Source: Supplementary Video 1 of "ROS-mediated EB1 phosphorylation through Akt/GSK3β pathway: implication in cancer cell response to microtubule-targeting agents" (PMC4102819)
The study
The authors use human cancer cell lines to ask how reactive oxygen species from mitochondria relate to microtubule behaviour and to the response to drugs such as vincristine. They compare normal EB1 with versions in which a candidate phosphorylation site (T166 or S155) is replaced by alanine.

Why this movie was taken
It belongs to the live imaging comparing U87-MG glioblastoma cells stably expressing wild-type EB1-GFP (probably this file), EB1 T166A-GFP or EB1 S155A-GFP, apparently without drug. EB1 binds the growing plus-ends of microtubules. Single panel, fluorescence, 60x objective; GFP signal appears dark on a light background. Methods give 31 images at 2 s intervals, about 60 s in all. No clock or scale bar is visible.

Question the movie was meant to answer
How do EB1-marked microtubule ends behave over time in these cells, in speed, length and persistence?

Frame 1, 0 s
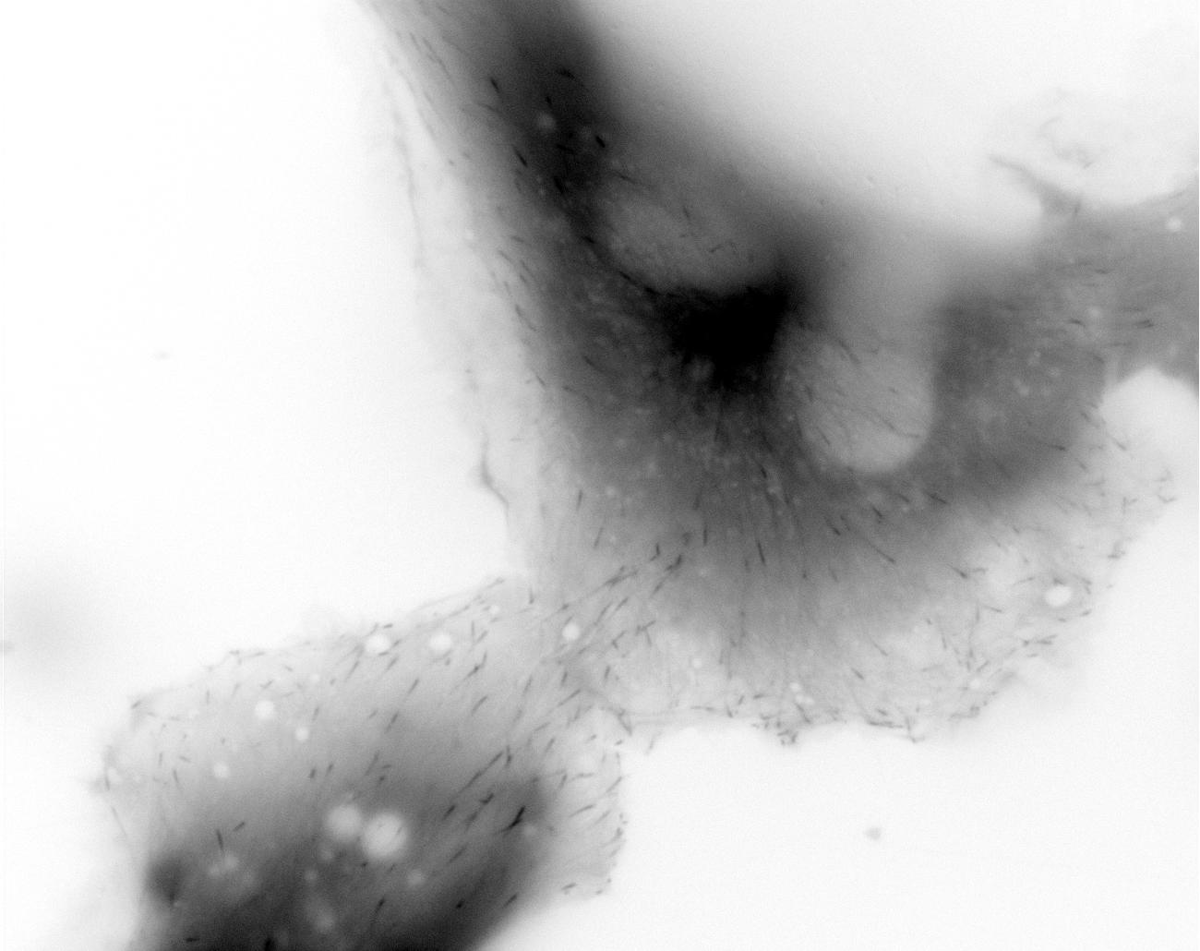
These U87-MG glioblastoma cells are assembling microtubules throughout their cytoplasm, and EB1-GFP marks the ends that are growing. The file order now points to the T166A form, because the first file of the set is itself a movie; the frames cannot tell the forms apart. From other work, EB proteins recognise the nucleotide state of recently added tubulin, before GTP hydrolysis and lattice maturation are complete (PMC7018511). Individual molecules exchange quickly, so a comet is a moving zone of binding sites whose length reflects growth speed and the rate of lattice maturation. When growth stops, the comet fades. The movie asks how fast, how long and how persistently these ends grow, for comparison with the other EB1 forms.

At this moment many ends carry separate, short EB1 dashes over a diffuse cytosolic pool, which looks densest where the cells are thick. Two pale ovals in the upper cell body are probably nuclei that largely exclude EB1; whether they belong to one binucleate cell or two overlapping cells is unclear. Comets and faint tracks fan out from the dense region between them, probably the centrosomal area, though cell thickness also adds signal there. In the thin lamella comets reach the margin, and some lie along it, while many in the lower cell share one oblique axis, suggesting an aligned array. A single frame cannot show direction or speed.

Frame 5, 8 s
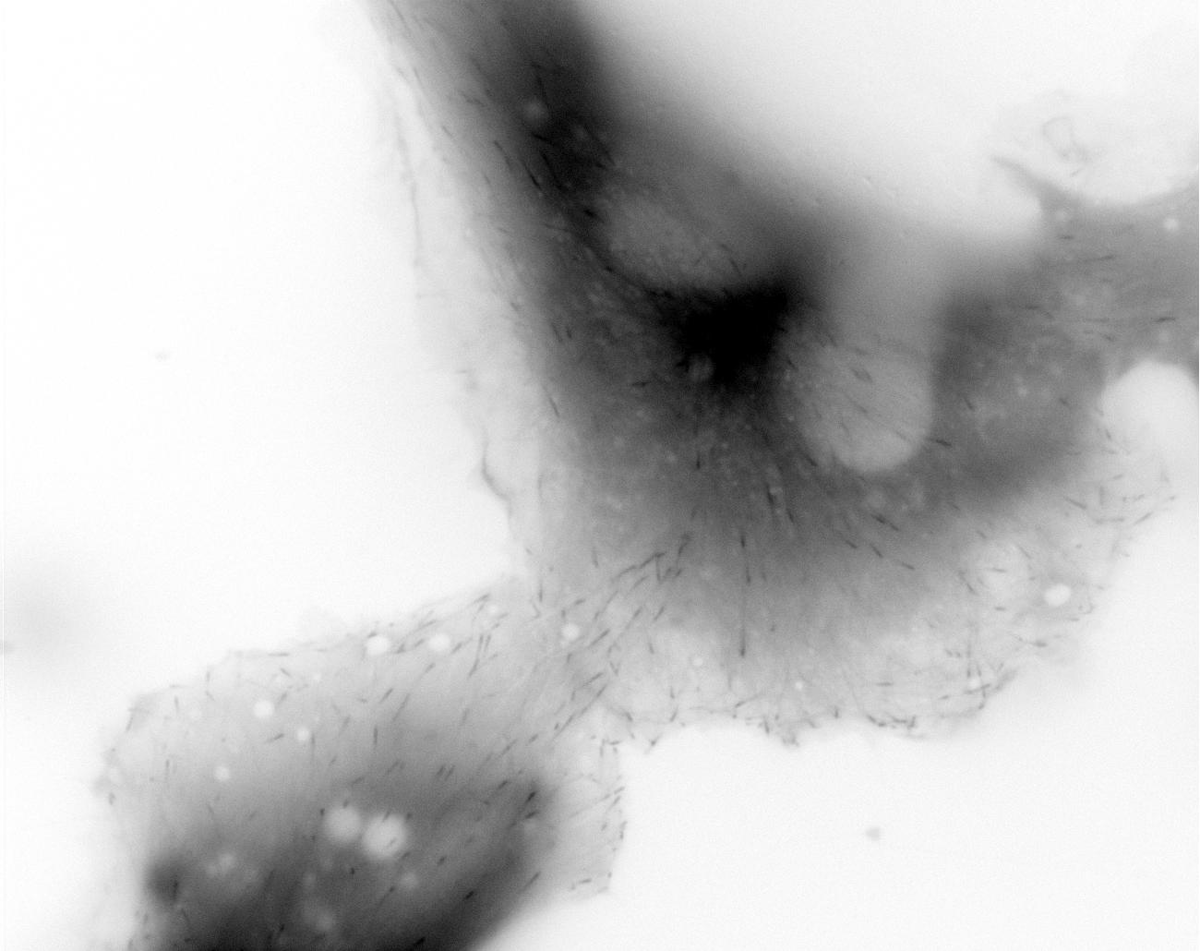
The microtubule arrays are renewing themselves while the cells hold their shape: growing ends advance, and EB1 leaves the lattice behind them. Over 8 s nearly every EB1 comet has shifted or been replaced, yet cell margins and nuclei barely move, so this is polymer growth rather than cell movement. Below the dense central region, comets appear to progress outward along fairly straight radial paths toward the lamella. That supports, without proving, a centrosomal origin there.

Comets also cross the pale nuclear area and emerge beyond its edge, so these microtubules probably pass over or under the nucleus, superimposed in widefield. At the lamella margin, EB1 dashes keep changing position and angle, some lying along the edge, consistent with ends being deflected there while others stop growing. A lost comet could equally mean a pause, catastrophe or an end leaving focus. Comet density looks broadly maintained, suggesting that losses are balanced by new or resumed growth, but speeds need tracking and a scale.

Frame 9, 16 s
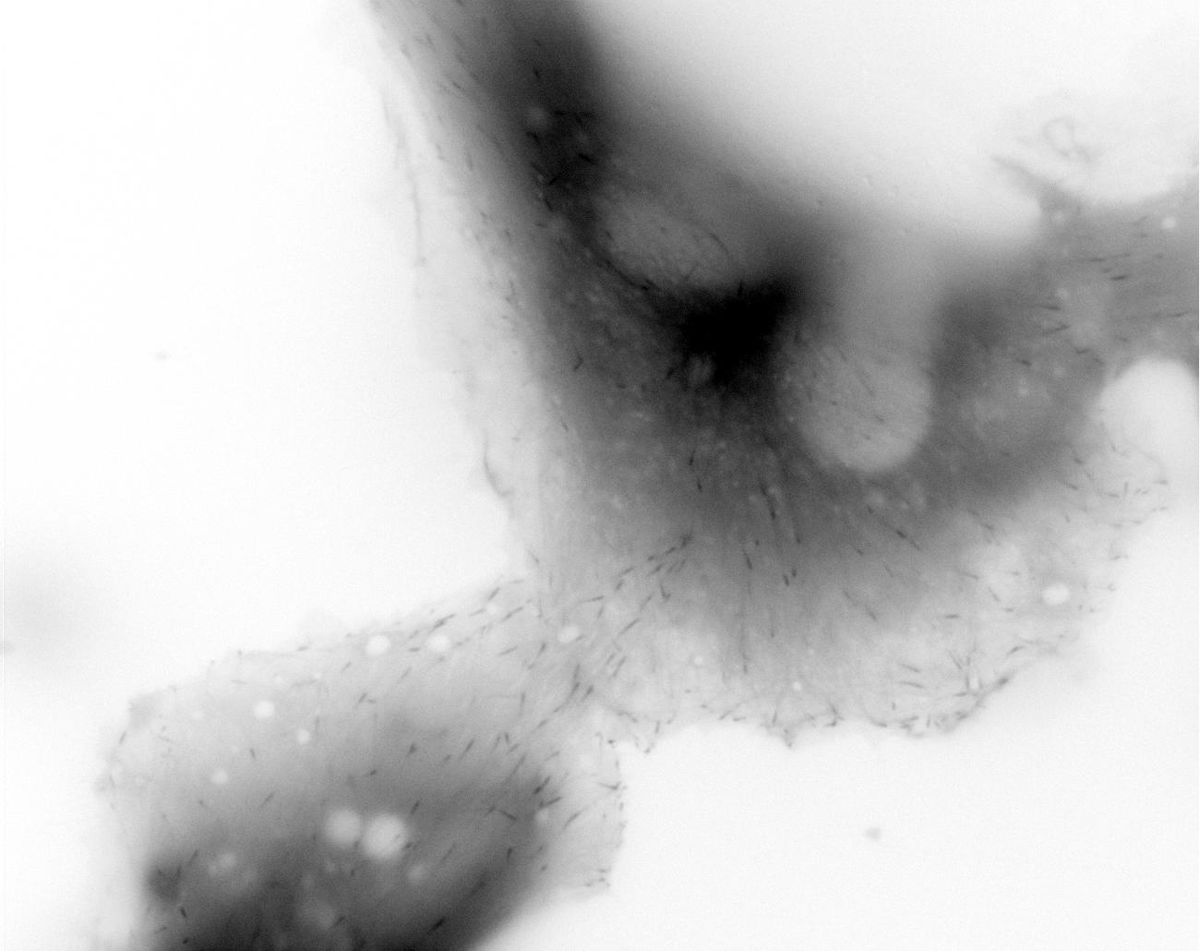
Both cells continue steady-state growth, and where they meet the lower cell keeps feeding growing ends into an organised array. EB1 comets there turn over individually, yet the oblique alignment persists, so new growth repeatedly follows the same axis, probably guided by existing microtubules, actin bundles or the narrow shape of the protrusion.

This array extends into the region occupied by the upper cell, and its comets keep clustering at a fairly fixed far limit without clearly passing beyond it. That suggests the lower cell sends a protrusion over or under its neighbour, with its microtubules stopping or turning near the hidden edge. Widefield superimposes the cells, so an array in the upper cell remains possible.

In the notch between the cells, one comet pointing along the upper cell's side advances steadily until about 12 s, then halts and weakens by 16 s, consistent with a pause or catastrophe at the neighbour's border, or loss of focus. A second comet beside it keeps growing in the same direction, so the halt belongs to one end rather than to the whole region. Elsewhere in the lower cell, a few comets cross at steep angles, so alignment is local rather than absolute.

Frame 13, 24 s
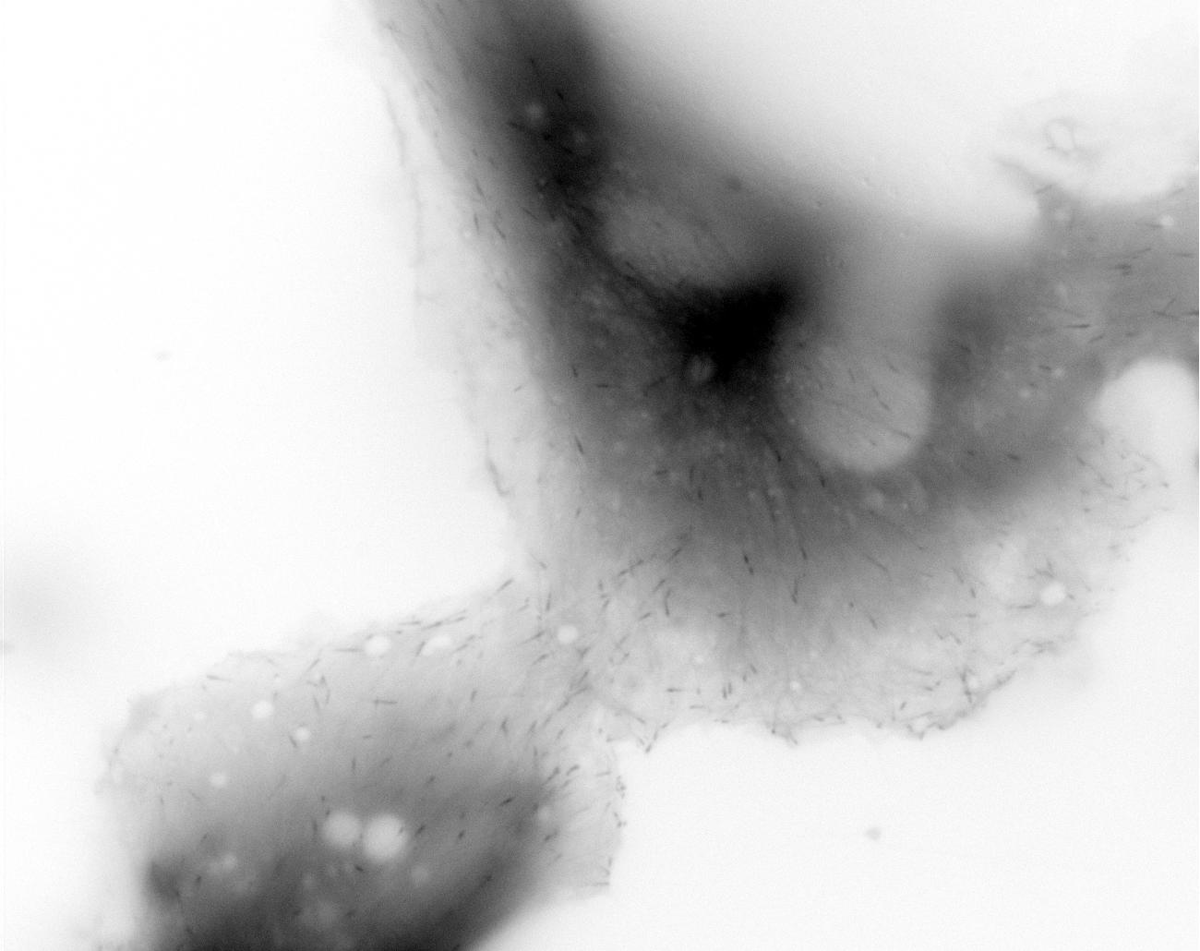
Along the lower cell's free upper margin, growing microtubules now run nearly parallel to the edge, and successive EB1 comets there line up toward the notch. One of them advances steadily along the cortex through the whole interval, so growth guided along this edge can persist for at least 8 s; actin or existing microtubules could provide the guide. The longest dashes could mean faster growth or slower lattice maturation, but overlapping comets would look the same.

Growth off this axis can also persist: deeper in the cell, a comet lying across the array stays visible from 20 to 24 s with little net advance, so that end probably grows slowly. At the array's far end, the cluster in the upper cell's territory has thinned and its comets point more variously. This weakens my earlier suggestion of a fixed limit set by a hidden cell edge.

Beside the margin, an EB1-excluding, vacuole-like compartment is round until about 16 s. A small pale body appears against its side at 18 s, and by 20 to 24 s there is a single elongated outline about twice as long as wide. That order fits a second compartment docking and perhaps merging, although deformation or overlap in depth would look similar.

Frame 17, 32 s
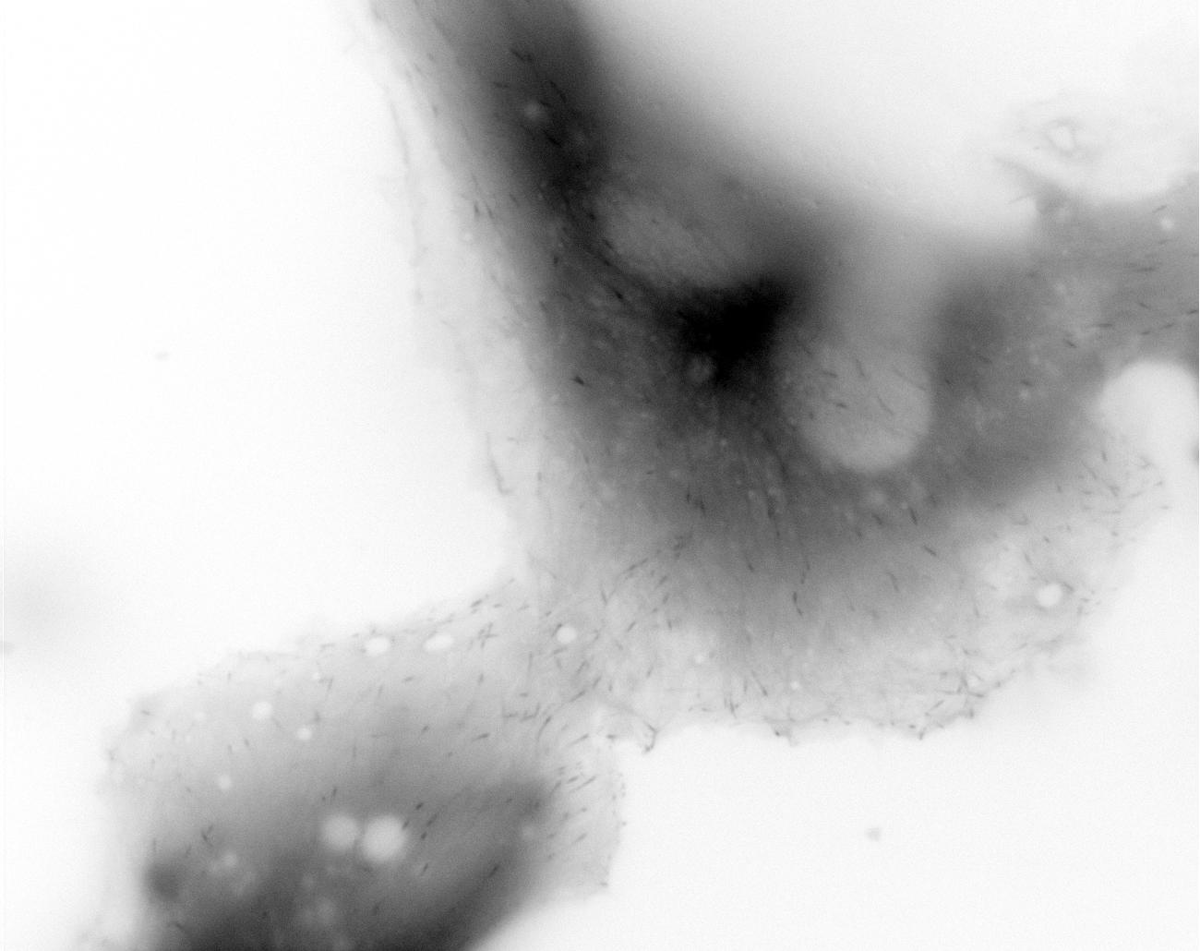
Growing ends in the upper cell keep pushing from the perinuclear region toward the lamella, but not all at the same rate. Just beyond the lower nucleus, several EB1 comets can be followed from about 28 to 32 s, creeping outward in small steps and keeping their orientation, so growth persists for at least several seconds there. Below the dense centre, EB1 signal instead stays at nearly the same slightly bent place throughout the 8 s. That may be a slowly growing end, successive ends following one track, or EB1-GFP weakly decorating the lattice; true cessation of growth should have made a comet fade.

At the thin margin, comets that lined the edge are partly replaced by a more angled cluster just inside it, consistent with rapid turnover among arriving ends. The lower cell likewise grows ends into its small flank lamella, with fewer now lying along its edge. Overall comet density shows no clear decline.

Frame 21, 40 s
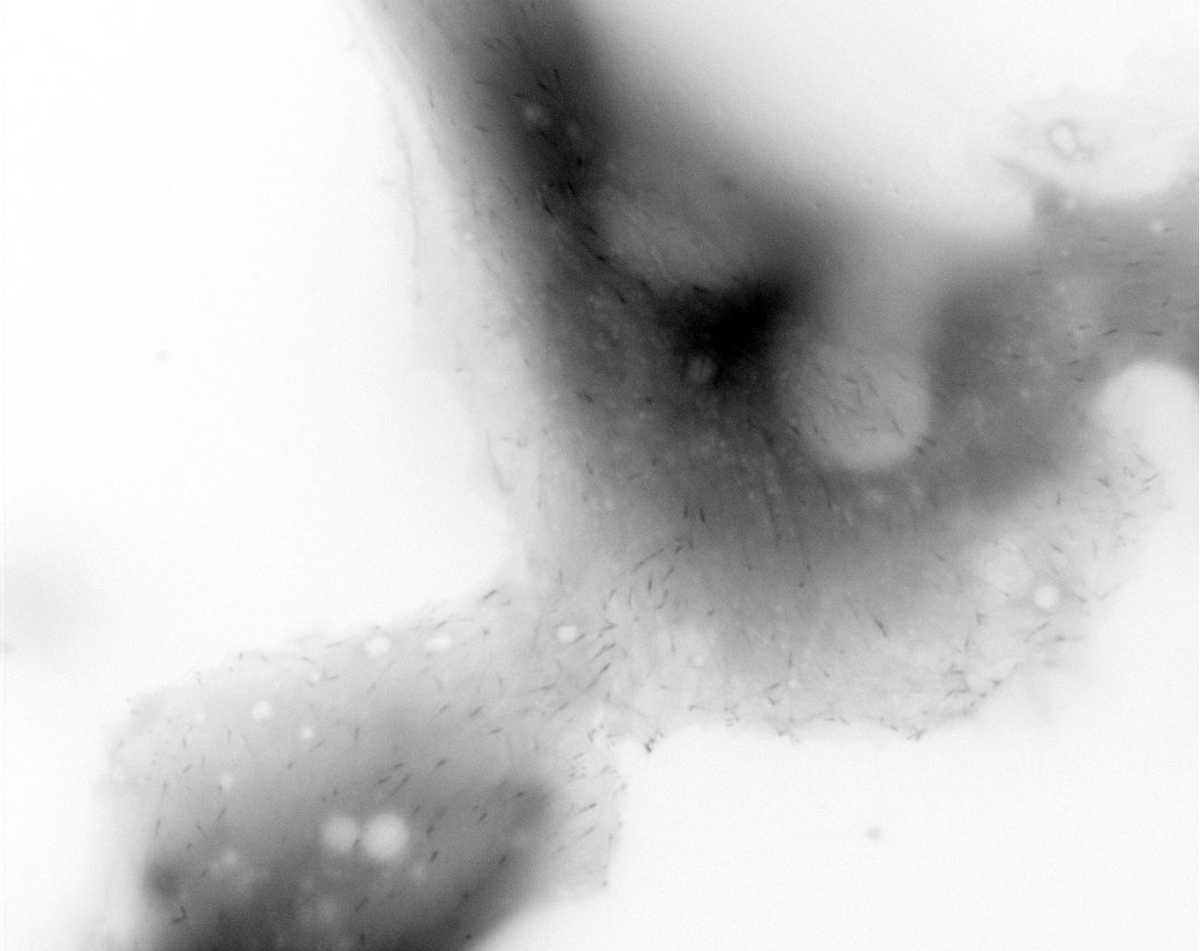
The lower cell keeps sending growing ends out of its thick body toward the junction. Above the paired EB1-excluding compartments, a small group of oblique comets shifts in that direction from about 36 to 40 s while holding its angle, so these ends persist for at least several seconds along a shared axis.

Growth is also sustained at the notch. A long EB1 dash that had been travelling along the free margin for at least 8 s advances at an ordinary pace from 34 to 38 s, then only slightly by 40 s, without fading. It may be slowing against the cortex, though successive ends taking the same route would look similar. Just behind it, a small group of crossing comets breaks up after 34 s, which suggests that meeting one another does not hold these ends in place.

In the upper cell, the bent signal below the dense centre has shrunk to a faint spot lying slightly farther out. This favours an end that is still growing, but slowly, over stable lattice decoration there. Comets over the lower nucleus still point in several directions. Along the same cell's free flank, the fold at the margin has weakened and a faint sheet without visible comets begins to show beyond it, probably a flattening ruffle or a new lamellipodium.

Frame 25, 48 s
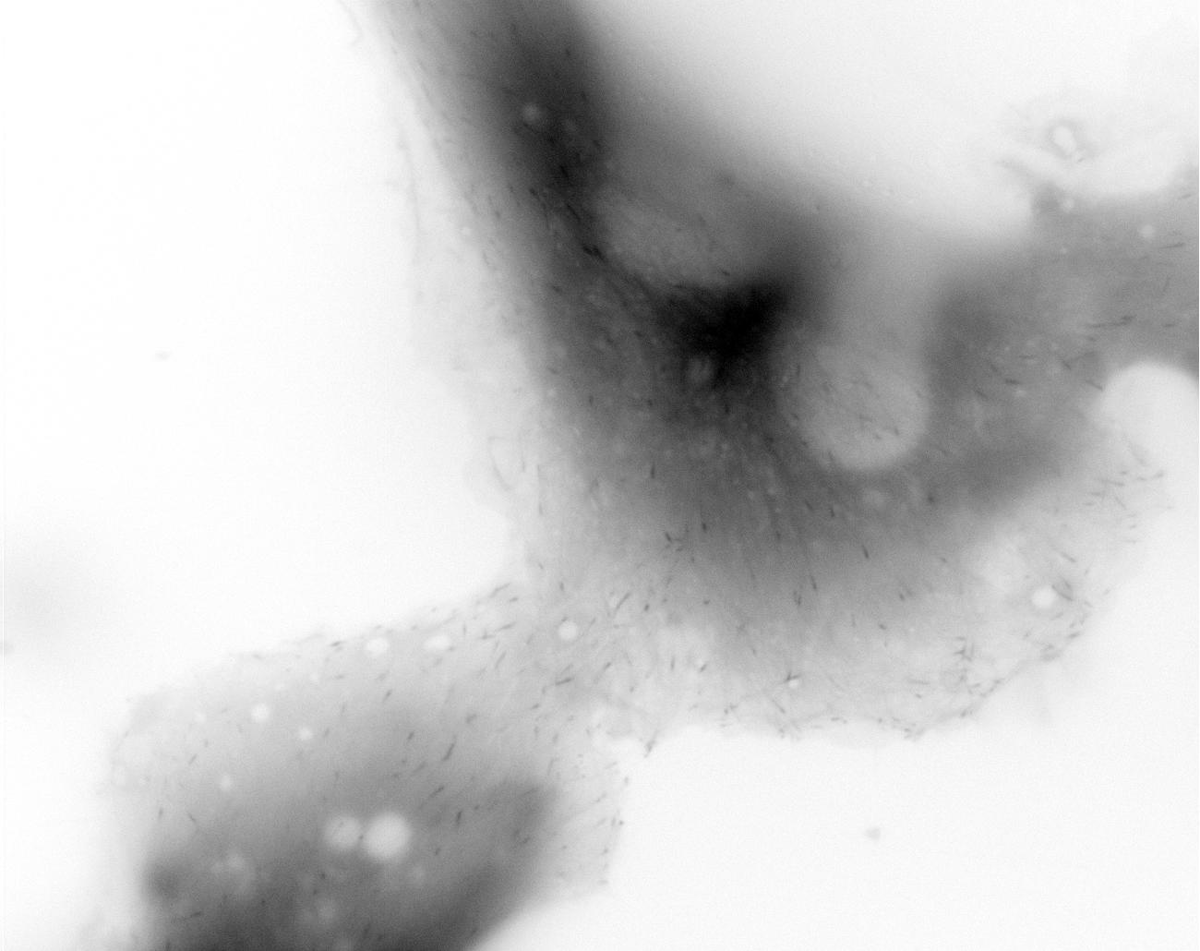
Growing ends in the upper cell are still extending from the perinuclear region on roughly radial paths. Below the dense centre, several EB1 comets at the outer ends of faint tracks creep outward in small steps from about 44 to 48 s and keep their orientation, so these ends persist for at least several seconds. The spot left by the bent signal strengthens from about 42 s and then moves outward at an ordinary pace, so a slow end has probably sped up; a new end on the same track would look alike.

Farther toward the junction, steeply outward-pointing comets meet the oblique array, and by 46 to 48 s they form a small crossing cluster. These microtubules may cross within one cell or be superimposed from two. The array's far end has thinned further, while the lower cell's body keeps many aligned comets. Fewer ends are therefore probably growing at that far end, although loss of focus could contribute. At the notch, the long dash resumes its advance along the margin after hesitating near 40 s.

The upper cell is also changing shape. A thin sheet, visible only through its diffuse EB1-GFP, now lies clearly beyond the flank margin, and another has begun to push out from the lower lamella edge since about 40 s. No comets are seen inside either sheet, so protrusion here is running ahead of microtubule growth and is probably driven by actin.

